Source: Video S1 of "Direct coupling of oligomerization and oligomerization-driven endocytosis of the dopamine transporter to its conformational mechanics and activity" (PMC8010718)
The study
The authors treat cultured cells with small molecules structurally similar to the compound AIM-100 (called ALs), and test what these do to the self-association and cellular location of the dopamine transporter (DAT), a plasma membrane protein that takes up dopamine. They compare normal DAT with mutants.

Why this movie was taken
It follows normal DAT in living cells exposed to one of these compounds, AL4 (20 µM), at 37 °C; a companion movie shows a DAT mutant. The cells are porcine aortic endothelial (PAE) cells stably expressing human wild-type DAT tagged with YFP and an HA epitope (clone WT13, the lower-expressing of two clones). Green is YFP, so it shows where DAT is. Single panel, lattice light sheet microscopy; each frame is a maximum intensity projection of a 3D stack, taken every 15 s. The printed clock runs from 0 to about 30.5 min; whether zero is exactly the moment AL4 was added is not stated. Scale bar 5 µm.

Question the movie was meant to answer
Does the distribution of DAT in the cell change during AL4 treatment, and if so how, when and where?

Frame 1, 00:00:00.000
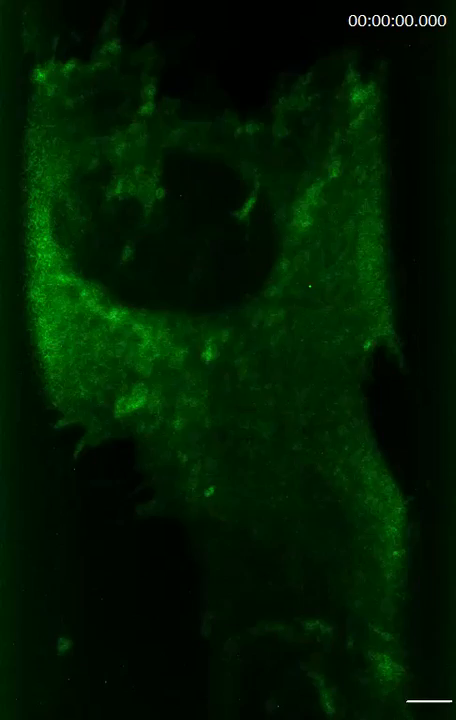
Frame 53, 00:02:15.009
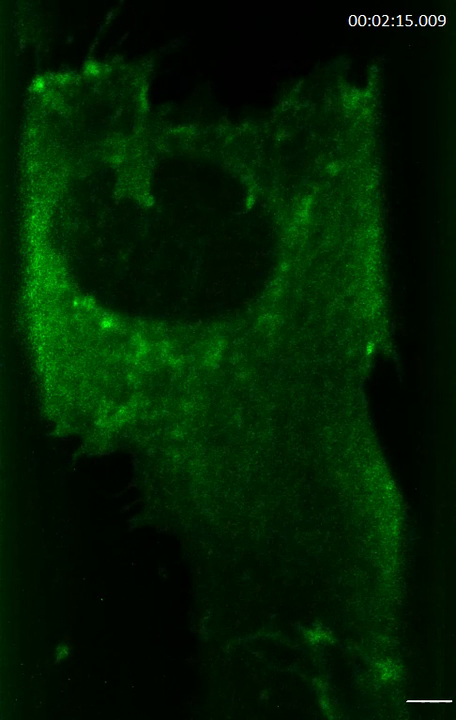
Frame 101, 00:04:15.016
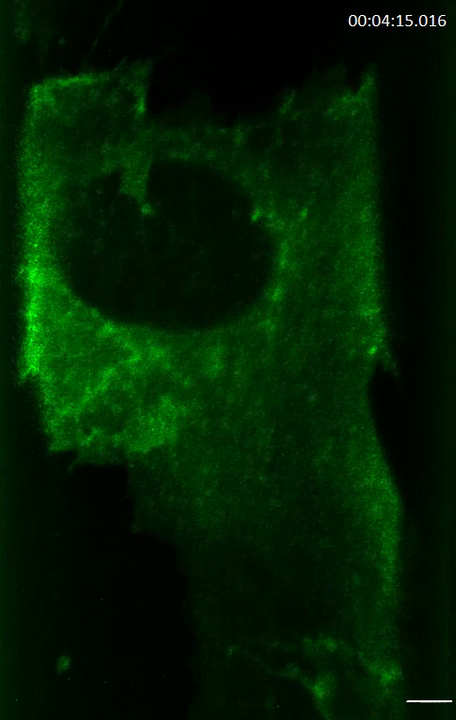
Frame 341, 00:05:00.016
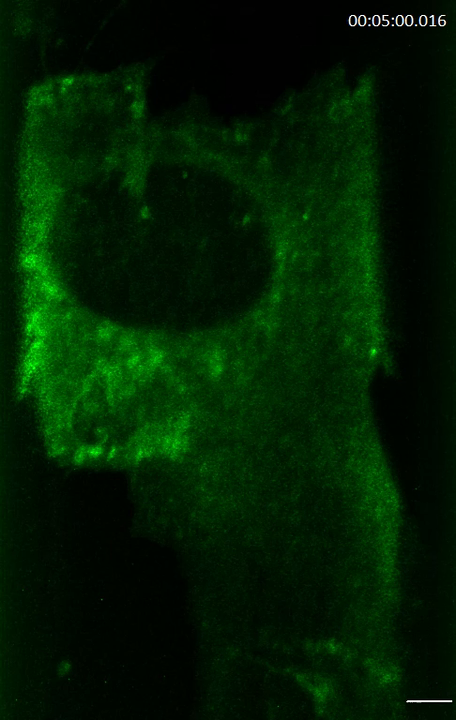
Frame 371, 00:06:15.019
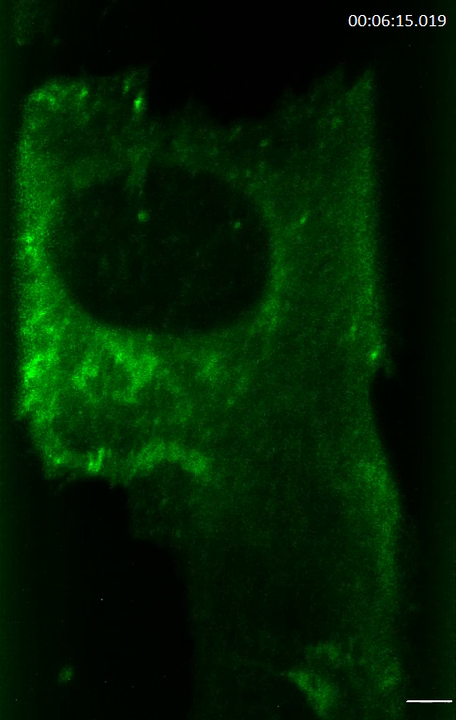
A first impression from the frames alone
The two perinuclear DAT clusters may fill compartments already present at time zero. Seen: diffuse DAT patches lie at roughly these two sites well before puncta spread. The smaller one shows as a spot or patch from frame 1 through about 6 min, and both are recognisable in the held 4:45 frames. By eye they sit about 4 µm from the nuclear border and about 7 to 8 µm apart, and the later clusters keep about the same offset and spacing while the nucleus moves by about 10 µm. Inference: earlier notes took the main patch for a remnant of folding. It could instead be a nucleus-linked organelle, such as Golgi or a recycling compartment, that already held some DAT and then received internalized DAT. That would mean AL4 loads an existing station instead of creating a new aggregate. Ruffles cross the same area between 2:45 and 10 min, so continuity through that period is uncertain.

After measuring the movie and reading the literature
Transporter clusters grow on earlier faint patches
In the one cell filmed, one of two bright transporter clusters that grow beside the nucleus can be traced back to a distinct spot in the first frame and the other only to a weak patch that becomes distinct by about 4 minutes; what the patches are was not tested, and the paper's own figure labels this cell as carrying a mutant transporter.

This rests on one cell with two cluster sites, and the tests that would identify the early patches, depth and organelle markers, cannot be run on projected images. There are also no frames known to precede the drug and no vehicle movie. So what follows concerns position and continuity, not mechanism.

In this movie the dopamine transporter leaves the surface as puncta and gathers in two clusters below the nucleus. The first reader suspected that both grow on patches present from the start. For one of the two, that is clear. Traced backward from 14 minutes, the small cluster returns to a spot brighter than all 70 control landing points in the first frame. The main cluster returns to a weak patch, brighter than 91% of controls at time zero and than all of them by 4 minutes. The brightest part of that early patch actually tracks about 2 µm to the left of the later cluster. A strip under the nucleus shows two bands throughout, with the main one wavering at 5-7 minutes. The small site fades between 7 and 12 minutes before brightening again. Spacing changes from 5.3 to 7.8 and back to 6.3 µm, so the pair is not rigid, though both accompany a nucleus that moves 10 µm.

Accompanying the nucleus does not make a patch internal, as a dot lying over the nucleus drifts similarly, and ruffles cross the area. Surface folds remain a serious rival, chiefly for the main site.

The paper changes the context. Figure 9 prints this same cell as the mutant lacking residues 1-65, while the video legend calls it wild type. Puncta visible by 6-7 minutes in the figure insets fit the mutant timing in the text, although my strict count rises lastingly only from about 17 minutes. The authors say this mutant leaves the endoplasmic reticulum slightly poorly, and Figure S8 shows juxtanuclear patches in at least three mutant cells given no AL compound. A resident internal pool is therefore unsurprising here and should not be extended to normal transporter.

The nearest opened study, PMC5896956, places AIM-100-internalised normal transporter in Rab5/EEA1 rather than Rab11 endosomes. The source reports juxtanuclear accumulation. What is left as new is small: in one cell, later clusters trace back to earlier patches. Neither of two other movies could test it. The labelling conflict is the more useful by-product. The decisive check is to locate the early patches in the original z stacks, with a Golgi marker.

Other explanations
A) Early patches, at least the main one, are dorsal folds or surface texture, and endosomes later cluster at a fixed juxtanuclear place: ~30%. For: main weak at zero and its brightest part tracks elsewhere, ruffles cross, no depth. Against: small site exceeds all 70 controls at time zero and the ruffle arcs sweep left while the bands stay.
B) Both sites are early endosomes already collecting at time zero (constitutive, or drug given before clock zero): ~17%. For: the small site starts as a compact spot; AIM-100 sends DAT to Rab5/EEA1 endosomes. Against: the main patch is diffuse at first.
C) Rab11 recycling compartment: <3%; after AIM-100, WT DAT is not in Rab11 endosomes. AL4 and ΔN-DAT were not tested there.
D) Tracker follows general flow or the nuclear edge: partly true, since neighbouring seeds move coherently, but controls land on median 0.96, so flow alone does not give the contrast.

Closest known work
Nearest opened: PMC5896956 (opened, passages). Same: PAE cells, related compound AIM-100, DAT gathers in endosomes, many perinuclear, Rab5/EEA1 positive and Rab11 negative. Differs: WT DAT, fixed-cell markers for the compartments, no tracing of a cluster back to time zero. PMC8010718 (opened, source): same cell; reports juxtanuclear accumulation and impaired ER exit of ΔN-DAT, not the continuity. Search listings only, not opened: PMC5511133 (DAT in filopodia), PMC3742698 (synucleins hold DAT in the ER). What is left as new: in 1 cell, the late clusters trace back to earlier patches (1 of 2 clearly from time zero). My searches were limited to titles and abstracts.

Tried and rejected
Threshold nuclear segmentation failed in many frames and was replaced by ray edges, which err where surface signal overlies the nucleus. First kymograph script crashed. Tracking without band-pass could follow the nuclear edge, so it was repeated with band-pass. The first small control grid did not separate the main site from controls at time zero (1.15 against 0.83-1.24), so a denser null was run: main still only above 91% of controls at zero. Puncta counts in Video S2 were swamped by surface texture. Co-movement rejected as proof of depth. Debris could not settle stage drift in the first 5 min, when it moved about 20 px.

